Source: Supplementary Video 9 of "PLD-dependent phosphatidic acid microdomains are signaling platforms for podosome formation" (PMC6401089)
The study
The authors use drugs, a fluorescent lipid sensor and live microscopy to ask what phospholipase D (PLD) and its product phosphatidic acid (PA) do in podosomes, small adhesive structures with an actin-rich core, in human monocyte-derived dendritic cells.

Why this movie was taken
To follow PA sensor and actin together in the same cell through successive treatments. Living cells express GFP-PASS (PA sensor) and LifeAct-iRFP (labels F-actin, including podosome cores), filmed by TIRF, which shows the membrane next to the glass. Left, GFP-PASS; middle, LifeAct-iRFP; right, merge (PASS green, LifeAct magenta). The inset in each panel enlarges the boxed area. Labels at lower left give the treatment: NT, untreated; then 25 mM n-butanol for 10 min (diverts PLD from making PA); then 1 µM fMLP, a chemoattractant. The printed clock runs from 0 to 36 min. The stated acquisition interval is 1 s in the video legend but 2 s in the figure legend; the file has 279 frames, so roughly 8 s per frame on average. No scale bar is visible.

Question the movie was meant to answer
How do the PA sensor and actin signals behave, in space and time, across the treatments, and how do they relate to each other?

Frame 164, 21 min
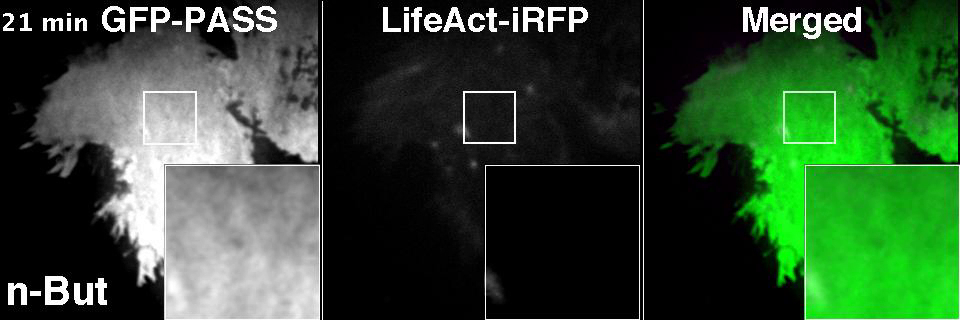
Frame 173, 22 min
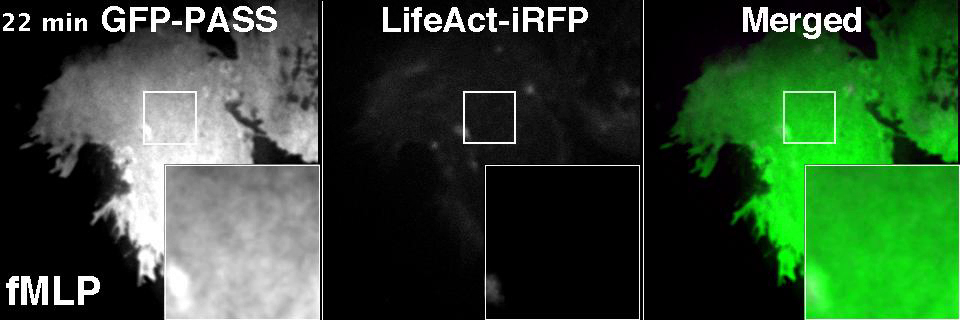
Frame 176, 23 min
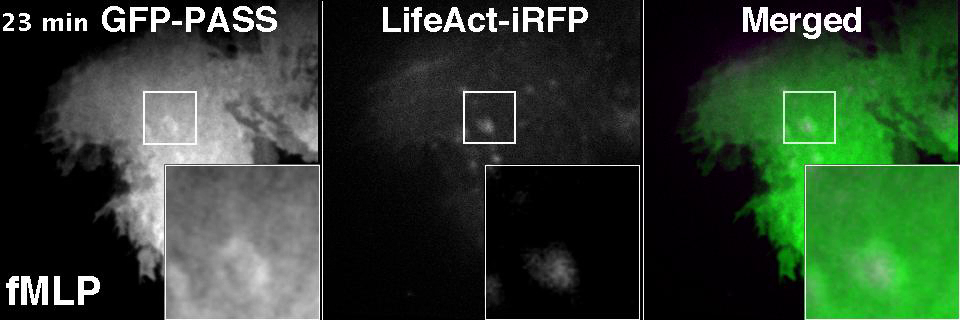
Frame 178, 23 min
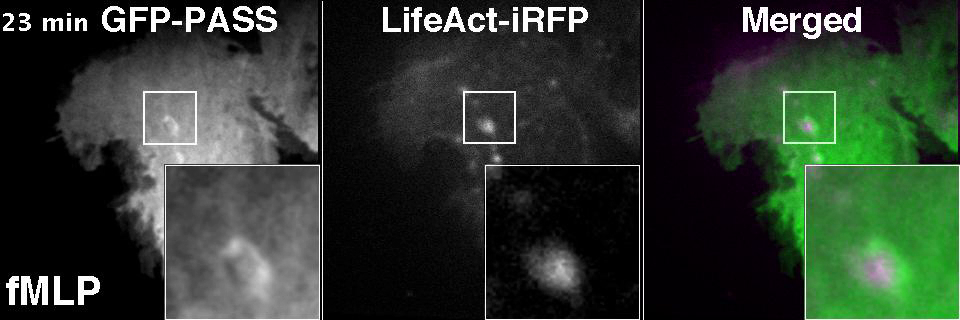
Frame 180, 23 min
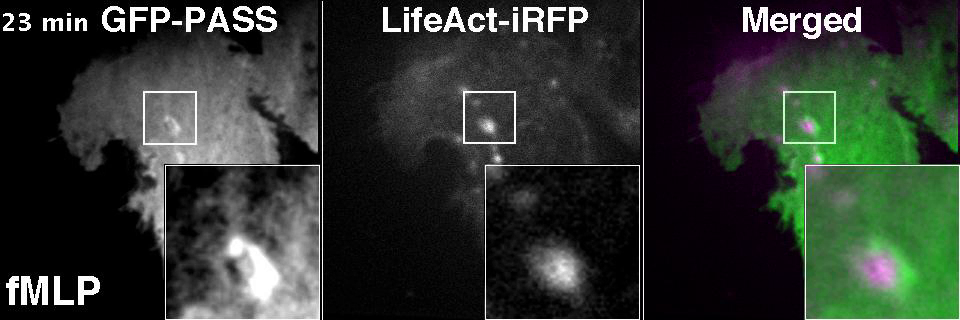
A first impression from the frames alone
PASS builds up at a dwindling core while PLD is diverted, and that core is among the first to regrow. Seen: late in butanol a PASS patch strengthens at a core whose LifeAct is weak and not growing. It begins before the fMLP label appears. After the view jumps, the same core carries PASS and is more than twice as bright in actin. Known: n-butanol diverts PLD products, but PA can also come from diacylglycerol kinase or residual PLD. Inference: a local PA pool that does not depend on PLD, or another lipid bound by PASS, may accumulate when a core stalls and prime it for regrowth. A membrane fold or sensor-carrying vesicle is the main alternative.

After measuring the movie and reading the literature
Sensor patch beside a membrane slit; priming untested
Late in butanol a lipid sensor brightens at one of five surviving actin spots in one dendritic cell, but that spot sits on a long-lived dark slit in the membrane and all five spots brighten again, so the movie does not show that the lipid primes regrowth.

The movie cannot test whether the lipid sensor marks phosphatidic acid (PA) here, because this cell has no neutral membrane marker or PA-blind sensor. Nor can five surviving cores, two largely saturated in the sensor channel, test whether the sensor predicts regrowth.

What is seen is real. In one of five survivors, in one cell, sensor signal rises from 0.98-0.99 of local background at frames 140-150 to 1.05 by frame 155 and 1.17 at frame 172, while actin stays weak and flat. The core can be followed across the view jump, since all five survivors shift together.

The priming reading is not supported. All five survivors brighten afterwards, but only this one had a clear rise at its actin peak (0.113, against -0.017 to 0.046). In a wider 4-px window two others also rise (0.094 and 0.079, near the 99% null of 0.084), off their actin. Rank correlations with regrowth run from -0.3 to 0.6, n=5. This core went 36-89-51 and soon declined; another went 22-103-67; three kept growing. Raw brightness across the jump is confounded, as LifeAct background more than doubles.

The place is telling. A dark slit, visible before and after butanol, maps to one point about 5 px from the patch in 11 of 12 matches; the authors' figure shows it too. After the jump the sensor forms a crescent there, 7-9 px from the actin peak, although the channels otherwise align within 2 px. Before the jump the gap is only about 4 px, so the separation is shown only afterwards. The slit is not resolved in late butanol.

Timing is less clean than reported. Frames look averaged over 6-7 frames. A small step precedes the fMLP label by about 18 frames, but the main climb starts about four frames ahead, with actin rising at a second core; it may be early fMLP or a disturbance.

By inference, the likeliest cause is a change in membrane amount or distance to the glass at the slit, with ordinary regrowth of a residual core (about 55%). PA from diacylglycerol kinase or residual PLD stays possible (about 13%).

No other movie combines this sensor with butanol. In a PLD2-inhibitor movie sensor patches outlast actin, but they are saturated and jump at drug addition. The source paper reports average sensor-actin correlation; I found no description or plot of this event. It is a single event with a probably ordinary cause.

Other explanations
1) Early fMLP or addition disturbance with the paper's PA-actin coupling (about 17%). For: main climb about 4 frames before the label, S2 actin rises with it, frames averaged. Against: first step at f151-158 is too early; S1 actin does not rise.
2) PA not made by PLD, or residual PLD, priming the core (about 13%). Tests needed: PA-blind sensor, DGK inhibitor, many survivors; the first two cannot be run. For: rise at the S1 actin peak; at-peak rise ranks weakly with immediate actin fold gain (Spearman 0.6, n=5, not significant); window rises at S2 and S5 are near the null 99%. Against: at-peak rise in 1 of 5, yet 5 of 5 brighten afterwards; rank with absolute gain 0.3, with later gain 0.0; window measure 0.0, -0.2, -0.3. S4 gains most at once without a measurable rise, but is saturated.
3) PASS-bearing vesicle or macropinosome (about 11%). For: ring shape at f178-183, fading over about 2 min; off-centre rises at S2, S5. Against: no arrival seen; ring lies on an old slit.
4) Display, focus or registration artefact (about 4%). For: sharpness rises near f141-150, just before the first step; box line crosses the spot; saturation. Against: sharpness is flat during the f166-172 climb, which is local.

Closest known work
Nearest, PMC6401089 (source, opened): same cell; PASS and actin rise and fall together on average; proposes a PA-actin feedforward loop and PA-shaped curvature. Left as new: only the timing and place of one PASS patch at a non-growing core before the fMLP label. PMC4245137 (opened by keyword): Spo20, the motif from which PASS derives, binds other anionic lipids and lacks stereospecific PA recognition; it is poorly sensitive to liposome size, which goes against curvature binding and leaves membrane amount or distance. Different construct and no podosomes. PMC4183593 (opened by keyword): 1-butanol acts mostly off PLD on chromaffin secretion; different cell and readout. PMC7140849 (search abstract only): curvature-sensitive actin model of podosomes; no PA.

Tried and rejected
LifeAct whole-panel registration locked on the fixed box (0,0). Whole-panel PASS registration of the slit depended on the mask and my script kept one component only, so it was replaced by matching the cell-cell gap. My first statement that S2 has no PASS change was too strong: it holds at the actin peak, not within 4 px. The frame-wide PASS test does not make S1 unique over the movie. Five cores, two saturated, cannot test prediction. Video 7: rear PASS patches brighten at a label and sharpness jump (0.119 to 0.157, f125-130), then outlast actin (LifeAct 45 to 3, PASS 231 to 211 by f180); this speaks mildly for PASS without growing actin but is saturated and spliced. Videos 5, 6 and 8 viewed as sheets only.

